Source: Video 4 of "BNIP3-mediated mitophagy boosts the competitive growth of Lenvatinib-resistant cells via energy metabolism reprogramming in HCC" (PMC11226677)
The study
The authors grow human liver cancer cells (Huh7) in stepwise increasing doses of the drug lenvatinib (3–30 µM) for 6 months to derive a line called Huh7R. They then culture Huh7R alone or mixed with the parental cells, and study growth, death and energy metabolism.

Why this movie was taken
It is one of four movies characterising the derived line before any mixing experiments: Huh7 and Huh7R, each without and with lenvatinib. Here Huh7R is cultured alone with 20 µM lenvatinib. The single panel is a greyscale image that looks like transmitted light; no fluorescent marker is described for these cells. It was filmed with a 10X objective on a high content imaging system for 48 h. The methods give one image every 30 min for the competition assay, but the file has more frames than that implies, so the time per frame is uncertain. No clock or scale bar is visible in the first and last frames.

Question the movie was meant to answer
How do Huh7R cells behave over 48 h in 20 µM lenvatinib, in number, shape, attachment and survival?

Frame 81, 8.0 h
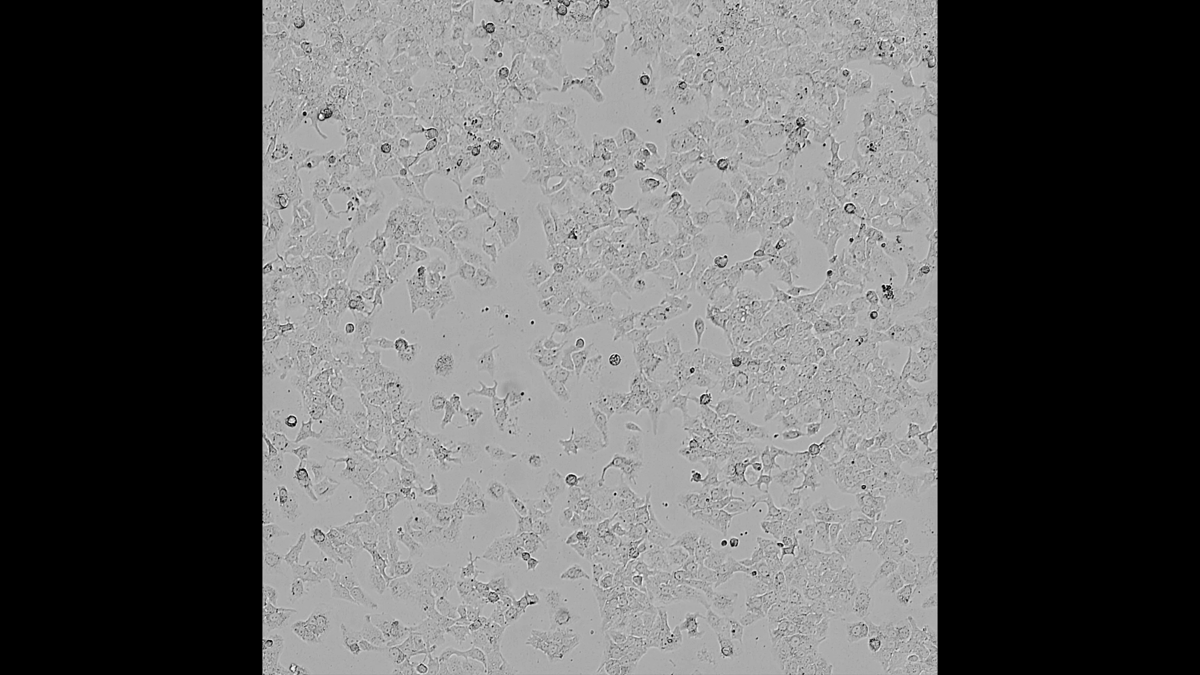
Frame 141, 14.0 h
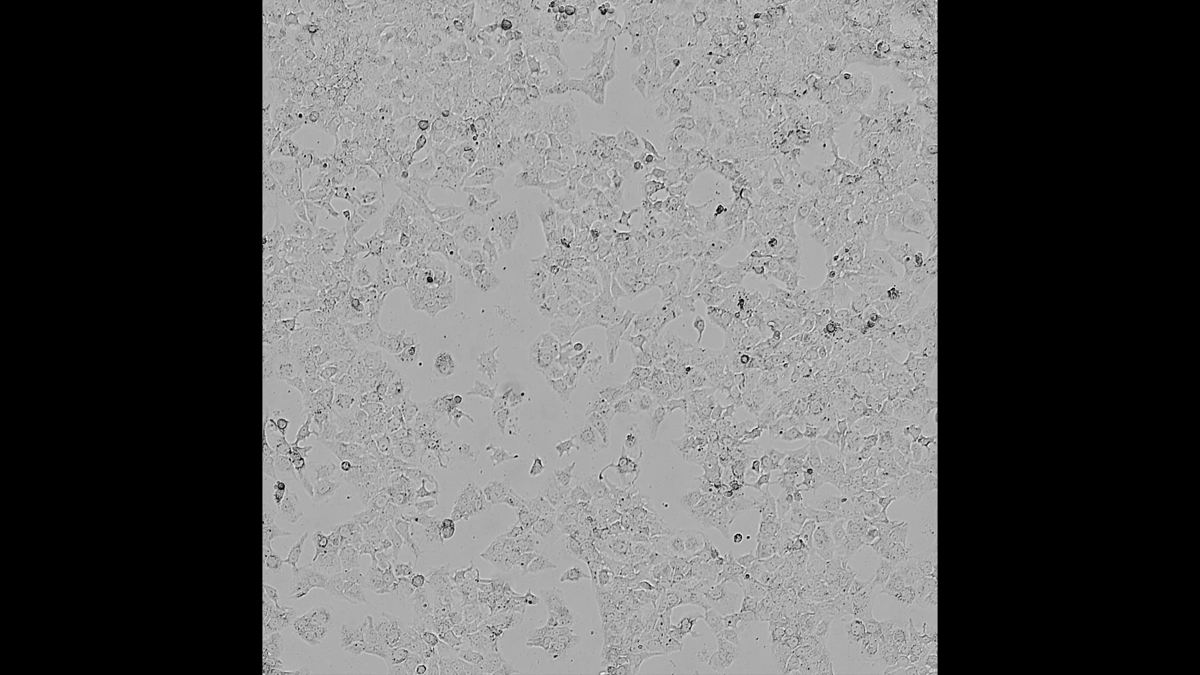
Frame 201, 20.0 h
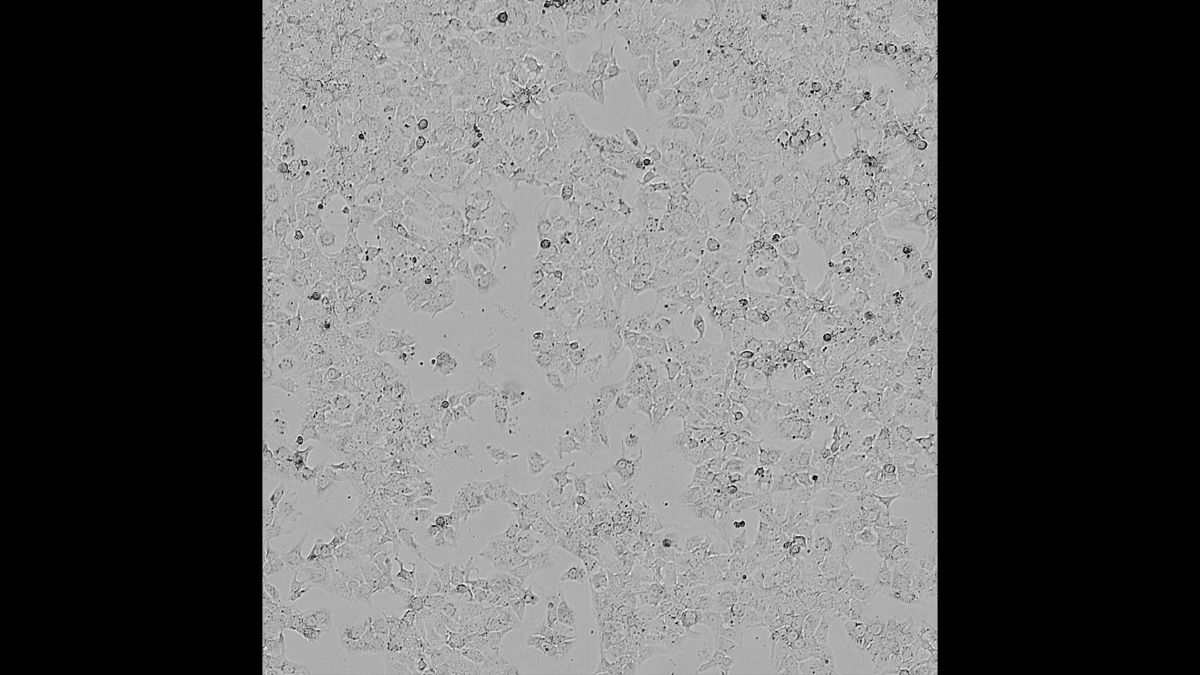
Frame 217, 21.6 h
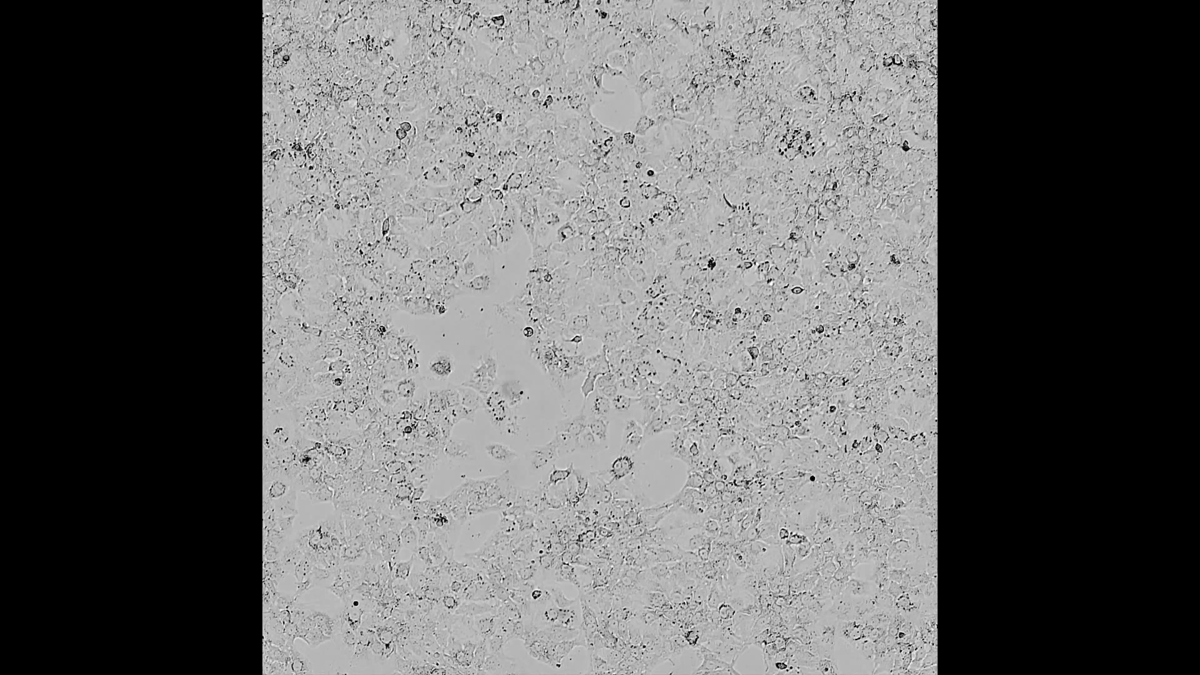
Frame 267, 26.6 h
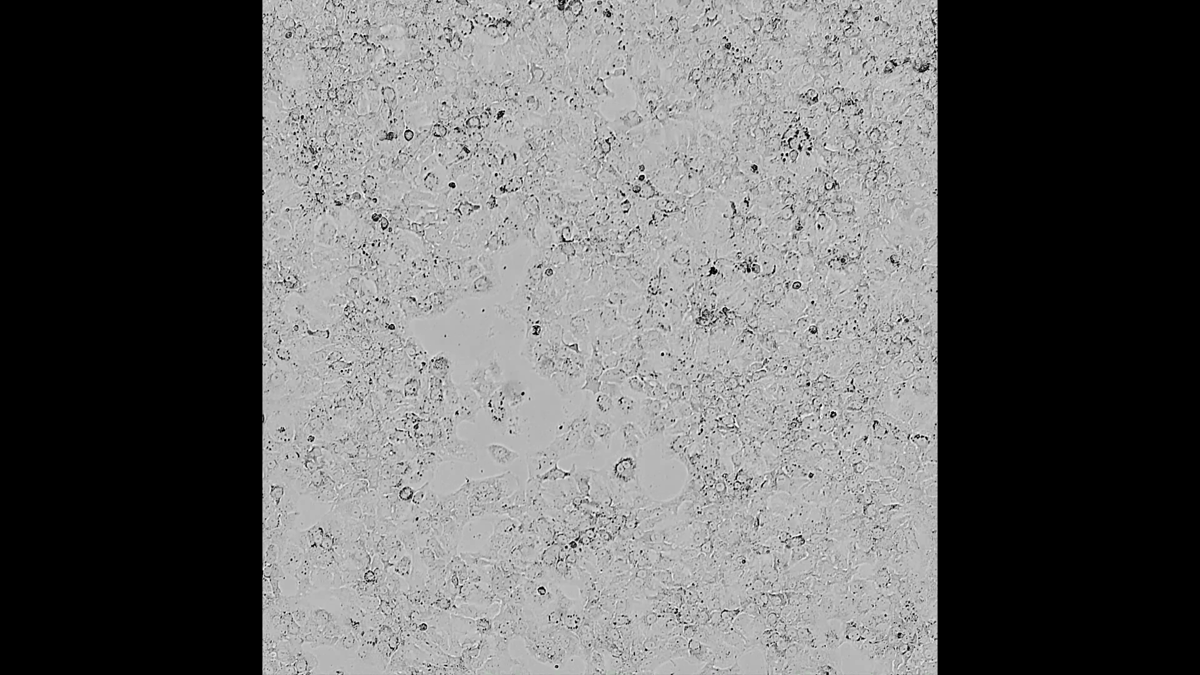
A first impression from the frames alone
One granule-loaded cell patch forms early and stays in place for the rest of the movie. Seen: dark material gathers in one small group of cells by about 8-10 h. The same site carries coarse dark granules around clear centres at 20, 21.6, 26.6, 36 and 48 h, across the jump, while adjacent cells remain much paler. Inference: these cells may be in a distinct, stable state, with large lysosomes, lipid or undigested cargo, or they may be neighbours that took up a dead cell early. A heritable patch would point to heterogeneity inside a line treated as uniform.

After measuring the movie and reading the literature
A few granule-packed cells persist for a day
In one movie of a drug-resistant liver cancer culture, one cluster of about three or four cells fills with coarse dark granules over the first 20 hours and stays more granular than its surroundings to the end of the 48-hour movie; its cause, and whether the trait is inherited, were not tested.

Not tested, and not testable from this 10X unlabelled film: what the granules are, whether a dead cell was eaten, and whether the loaded cells descend from one founder. The claim kept is one patch of about 3-4 cells in one movie.

That observation holds. In the upper right of the Huh7R sheet in 20 uM lenvatinib, a few touching cells acquire coarse dark granules around clear, nucleus-like centres. The patch holds about 2 granules in the first 12 h, 5.8 at 17-21 h and 8.5-9.6 afterwards; an equal area around it holds 0.4-0.9 until 31 h, rising to 2.0 late. Averaged over time it has 8.5 granules against 4.5 at the next site before the imaging jump, 9.0 against 4.7 after it, and 9.1 against 6.7 in the last third. The jump at frame 217, which the other opened 10X movies have at frame 222, did not create it.

Several measurements weaken the first reader's version. By dark density the patch is usually among the top few sites, not first, and is the end of a smooth tail. Other sites persist too. Dark material gathers at frames 82-97, but discrete granules become exceptional only at about 17-18 h, and the site looked dark from the start because rounded cells sat there. By frame 479 another site exceeds it.

The granules are very probably inside cells: they ring nuclei, rearrange and increase, while a fixed speck beside them stays put. Two events near the origin matter. A dark round cell at frames 17-22 is followed by two small cells, as in a division. Later a dark round body disappears at frames 82-92 as coarse dark material appears. This could be corpse uptake or a dividing cell re-spreading; the delay of several hours before granules multiply does not choose.

Of four other 10X movies, one (Video 3, untreated Huh7R) shows by eye a single cell with similar granules from its first image for at least 21 h. The automatic count missed that cell, so its finding nothing in Videos 1, 2 and 8 is no proof of absence.

A heritable subpopulation therefore rests on one patch with unresolved lineage. Ordinary variation in lysosome, residual-body or lipid load, clustered through sisters or a shared meal, suffices. The paper does not mention or plot it in the passages searched, Fig. 1 or Supplementary Fig. 1. Engulfment by hepatocytes and other non-professional phagocytes is established. Real, but modest.

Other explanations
These overlap, so the figures do not sum to 100.
1. An engulfed dead cell as the main source (about 30%). For: body lost at frames 82-92 with dark fragments at the same place, one event. Against: granules rise mainly at 14-20 h and hold for over 25 h.
2. Heritable distinct subpopulation in Huh7R (about 7%). For: persistence, outlier count, a possible division near the origin. Against: n = 1 patch, lineage unresolved, smooth distribution by density, Video 3 case about one cell and not picked up by the count.
3. Stressed, vacuolating cells (about 15%). For: rounded dark cells at the site at 0-8 h and at frames 419-452. Against: the loaded group remains attached to 48 h.
4. Debris on top of cells (about 5%). Against: perinuclear arrangement, rearrangement and increase; crystals and debris in Video 3 look different.
5. Focus or contrast artefact (about 3%). For: the jump raises contrast everywhere. Against: the patch already led by count before it (8.5 vs 4.5).

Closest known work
PMC5790054 (opened), the nearest: review stating that hepatocytes engulf apoptotic and necrotic cells. Same: a possible source of persistent granules in liver-type cells. Differs: no live imaging of a granule-loaded patch, no lenvatinib-resistant line. What is left as new is only the description of one such patch.
PMC6695441 (opened): 21 normal cell lines phagocytose homotypic dead cells, and cancer cells are described as doing so; different cells, scored with dyes.
Search results only, not opened: PMC2410258 (hepatocyte uptake of apoptotic bodies); PMC8836802 (asymmetric lysosome inheritance in neural stem cells); PMC6776510 (lysosomal sequestration of sorafenib in HCC); PMC7351753 and PMC4937419 (lipid droplets in Huh7).

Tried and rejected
Artefact of the frame-217 jump: rejected, the patch leads by count before it. Surface debris: unlikely. Chance clustering of granules: a negative-binomial tail of 5e-5 to 9e-5 per position over about 1800 correlated positions gives about 0.1-0.15 expected, so one image alone does not exclude chance; persistence is the stronger point. Two populations by dark density: not found. Density ranking in other movies mixes in crystals, debris and rounded cells. The discrete count misses the visible Video 3 cell, so it cannot show absence elsewhere. Video 5 for uptake of red debris: confounded by outlines of red cells.

